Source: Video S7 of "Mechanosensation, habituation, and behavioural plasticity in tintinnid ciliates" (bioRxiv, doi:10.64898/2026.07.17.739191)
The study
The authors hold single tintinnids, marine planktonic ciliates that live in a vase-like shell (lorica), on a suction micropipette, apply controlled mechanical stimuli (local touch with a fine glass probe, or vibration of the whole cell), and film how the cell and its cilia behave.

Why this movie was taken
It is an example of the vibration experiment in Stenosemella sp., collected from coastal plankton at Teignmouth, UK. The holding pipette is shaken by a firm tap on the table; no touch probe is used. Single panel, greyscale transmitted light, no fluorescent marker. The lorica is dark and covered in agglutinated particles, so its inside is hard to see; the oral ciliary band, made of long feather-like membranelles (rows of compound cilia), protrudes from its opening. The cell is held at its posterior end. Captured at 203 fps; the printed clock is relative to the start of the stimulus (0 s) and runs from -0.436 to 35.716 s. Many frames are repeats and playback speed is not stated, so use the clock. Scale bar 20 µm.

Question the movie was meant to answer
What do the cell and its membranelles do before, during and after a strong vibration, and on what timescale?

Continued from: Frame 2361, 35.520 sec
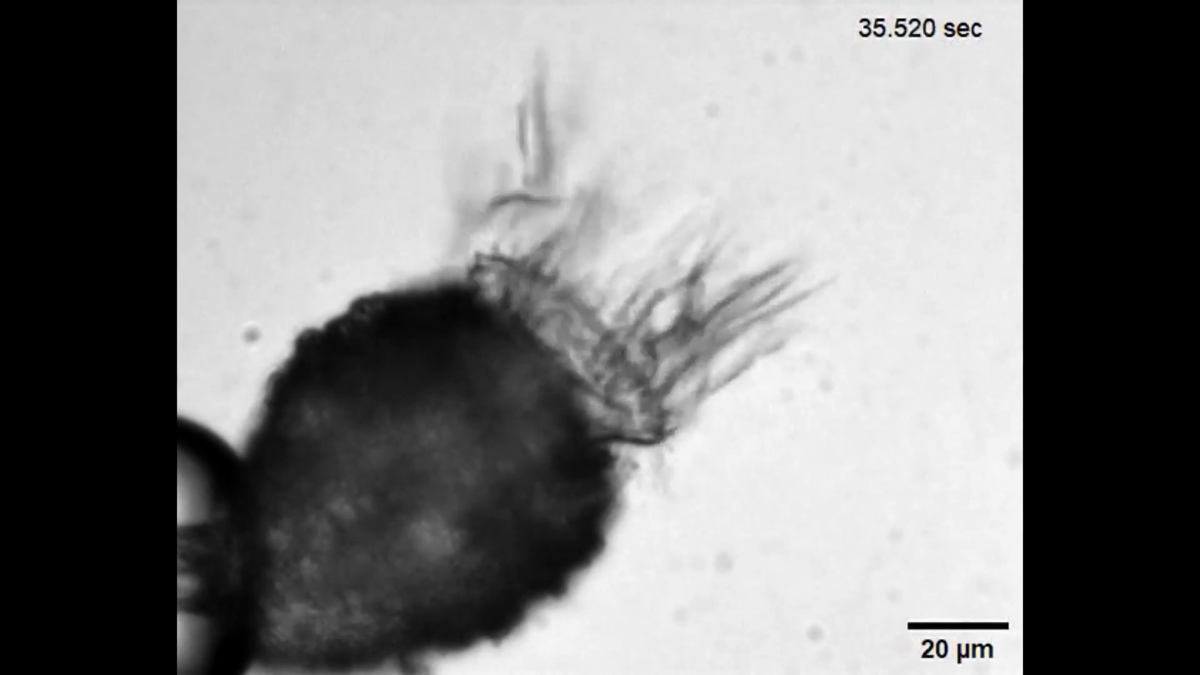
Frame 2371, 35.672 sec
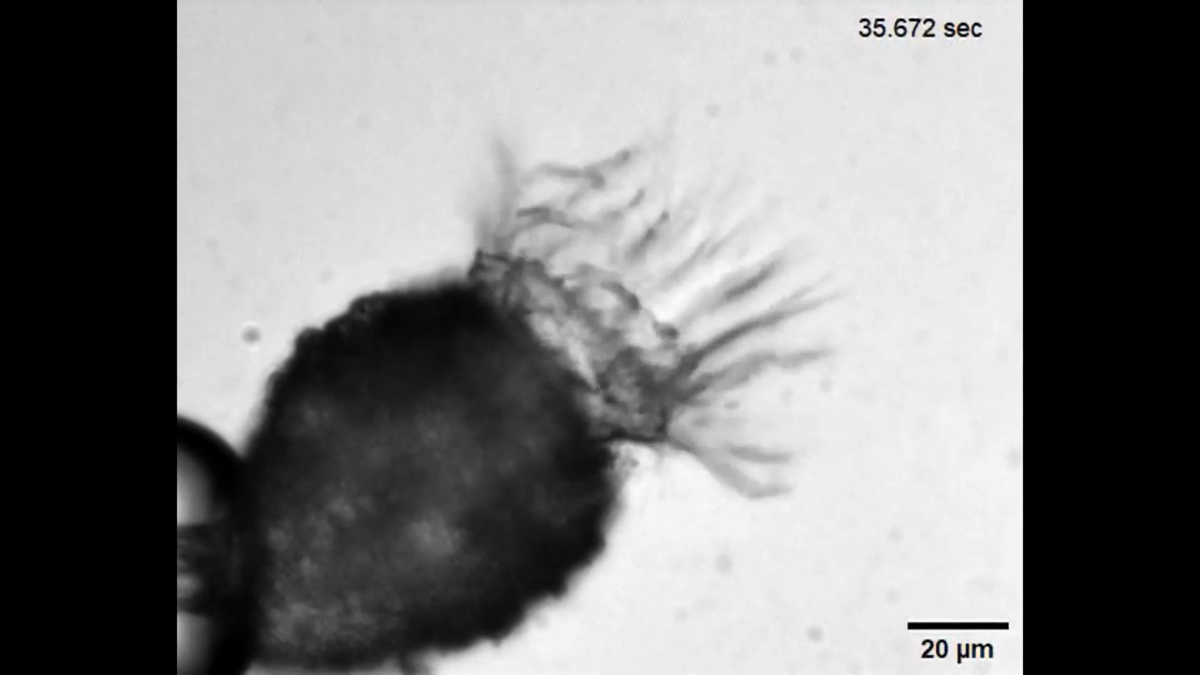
The membranelles sweep from a gathered to a widely spread arrangement within about 0.15 s, so the cell is beating strongly even though its extension is incomplete. On one side of the oral band, the forward bundle of 35.520 s loosens by 35.589 s, with one blurred blade already leaning outward, and by 35.672 s the outermost blades bend back past the rim. Opposite them, upright and sharply bent blades become a row with similar forward-curved tips, each slightly offset from the next. That graded order around the band is what a metachronal wave should look like, and it resembles the pre-tap pattern, though wave direction and frequency at this speed remain unresolved.

The scalloped translucent sheet over the opening returns at 35.672 s. Its coming and going supports inward-folded blades, although a flexing peristomial margin is possible. The membranelle bases stand about 12.5 µm beyond the rim, against about 22 µm before the tap, and at the recent creep would advance too little to notice here. Motility has probably outpaced relaxation of the contractile apparatus.

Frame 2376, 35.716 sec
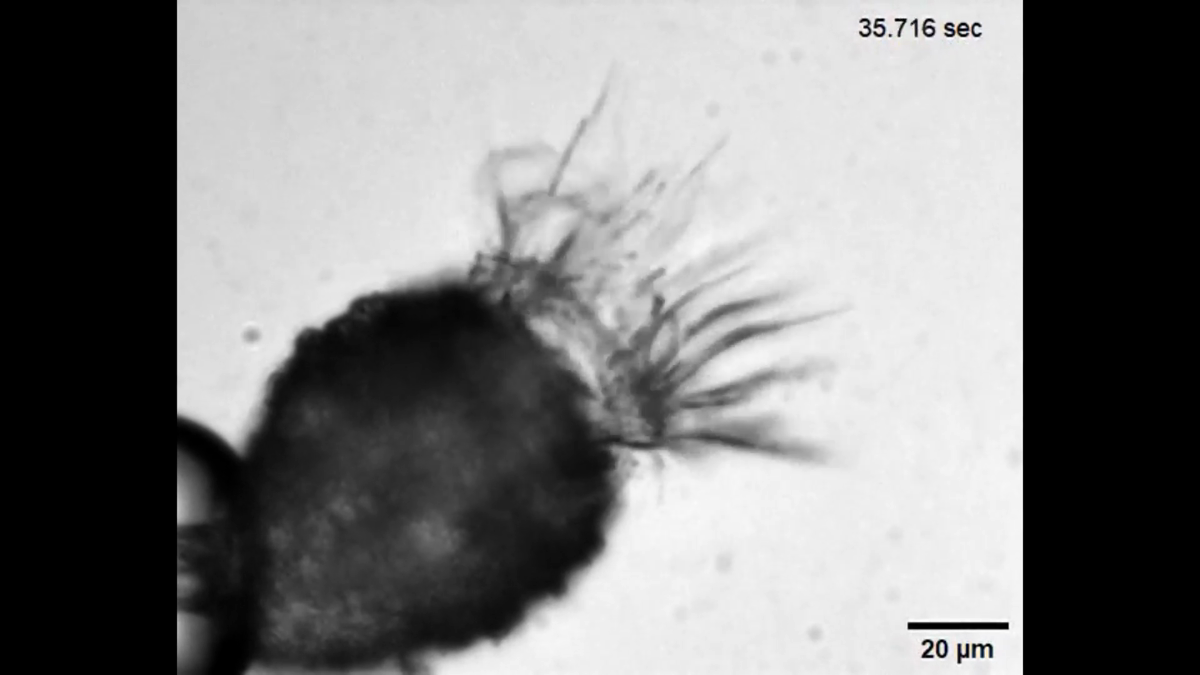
The membranelles complete another large, fast change of posture in 44 ms, too brief for visible body movement, so the movie ends with motility restored but extension still partial and under way. The blades that bent back past the rim give way to ones pointing forward; because a full stroke could fit within 44 ms, their true tip speed cannot be read from this change. Across the band, the row of forward-curved tips has broken up into one straight blade beside a sharply hooked one. The scalloped sheet disappears again, which favours inward-folded blades over a body margin. The membranelle bases stand about 12 to 13 µm beyond the rim, a little over half their pre-tap distance.

In this cell, then, one tap caused withdrawal within 74 ms, a largely hidden phase of about 7 s, slow unfolding, isolated strokes from about 12.5 s, slow bend waves across the band from about 17 s, near-continuous beating from about 26.5 s and steady body emergence from about 28 s. The asymmetry fits rapid contraction, probably calcium-triggered, followed by slow relaxation, with ciliary motility recovering separately; the movie measures neither calcium nor the sensor.

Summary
*Stenosemella* feeds and swims with a ring of membranelles that it must expose outside its lorica, and it protects them by pulling the whole cell inside. Before the tap, the peristome stood clear of the rim and the membranelles beat in graded sequence. Retraction was visible by 0.010 s and complete by 0.074 s. The cell then stayed hidden, apart from a small bump at 2 to 3 s, until a fringe of folded membranelles grew from about 7 s. The membranelles separated by 13.4 s and made isolated local strokes at about 12.75 and 13.7 s. From about 17 s single bend waves crossed the oral band slowly, always starting on the same side; strokes came closer together from 24.8 s and were nearly continuous from about 26.5 s. The membranelle bases moved clear of the rim from about 28 s at about 1 µm/s. At 35.716 s beating looked nearly restored, but the bases stood only about 12 to 13 µm out, against about 22 µm before. Fast contraction, probably calcium-triggered, followed by slow relaxation would explain this asymmetry. The movie shows neither calcium, the contractile apparatus nor the sensor, although in transparent-walled *Schmidingerella* from the same study the same kind of stimulus visibly shortens a stalk.

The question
The movie answers this partly. It clearly shows the whole-cell response: the cell is extended and beating at -0.436 to -0.069 s, retracting at 0.010 s, and fully inside from 0.074 s. Its membranelles re-emerge from about 7 s, strokes and bend waves return from 12.5 to 23 s, near-continuous beating from about 26.5 s, and the body is still extending at 35.716 s. Withdrawal therefore takes tens of milliseconds and recovery tens of seconds. It does not show whether the membranelles stop, reverse or only fold during withdrawal, because 0.010 s is one blurred frame and the lorica then hides them. Samples about 65 ms apart leave beat frequency unresolved; an unstimulated *Stenosemella* in the same study beats near 31 Hz. One tap to one cell cannot establish reproducibility or the response threshold.

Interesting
1. The hold outlasts the shaking. The holder was still by about 2 s, but clear emergence began at about 7 s. This could mean slow calcium clearance or a regulated delay. I am confident of the delay, not the cause. Varying tap strength and repetition, with calcium imaging, would test it.

2. Beating returns by degrees, through solitary bend waves. At 17.35 to 18.0, 18.7 to 19.3 and 21.6 to 22.75 s a fold crossed the band at roughly 35 to 50 µm/s, with quiet spells between, and strokes then came about 0.7 s apart at 24.8 to 26.1 s. Neighbours are therefore coupled before continuous beating resumes. I am confident of the waves and the rising rate. Whether coupling is hydrodynamic, by contact or internal is open. Tracking single blades at the full 203 fps, with calcium imaging, would test this.

3. Near-continuous beating preceded measurable body emergence by about 2 s, and isolated strokes by about 15 s. The body then advanced steadily, at about 1.2 µm/s slowing to 0.9, and had not stopped by the end. Thrust may help pull the cell out, or the two systems may simply recover at different rates. The order is fairly secure in this cell, while thrust is a guess. Slowing the cilia, for instance with raised viscosity, and timing emergence in many cells would help, with controls for drag on the body.

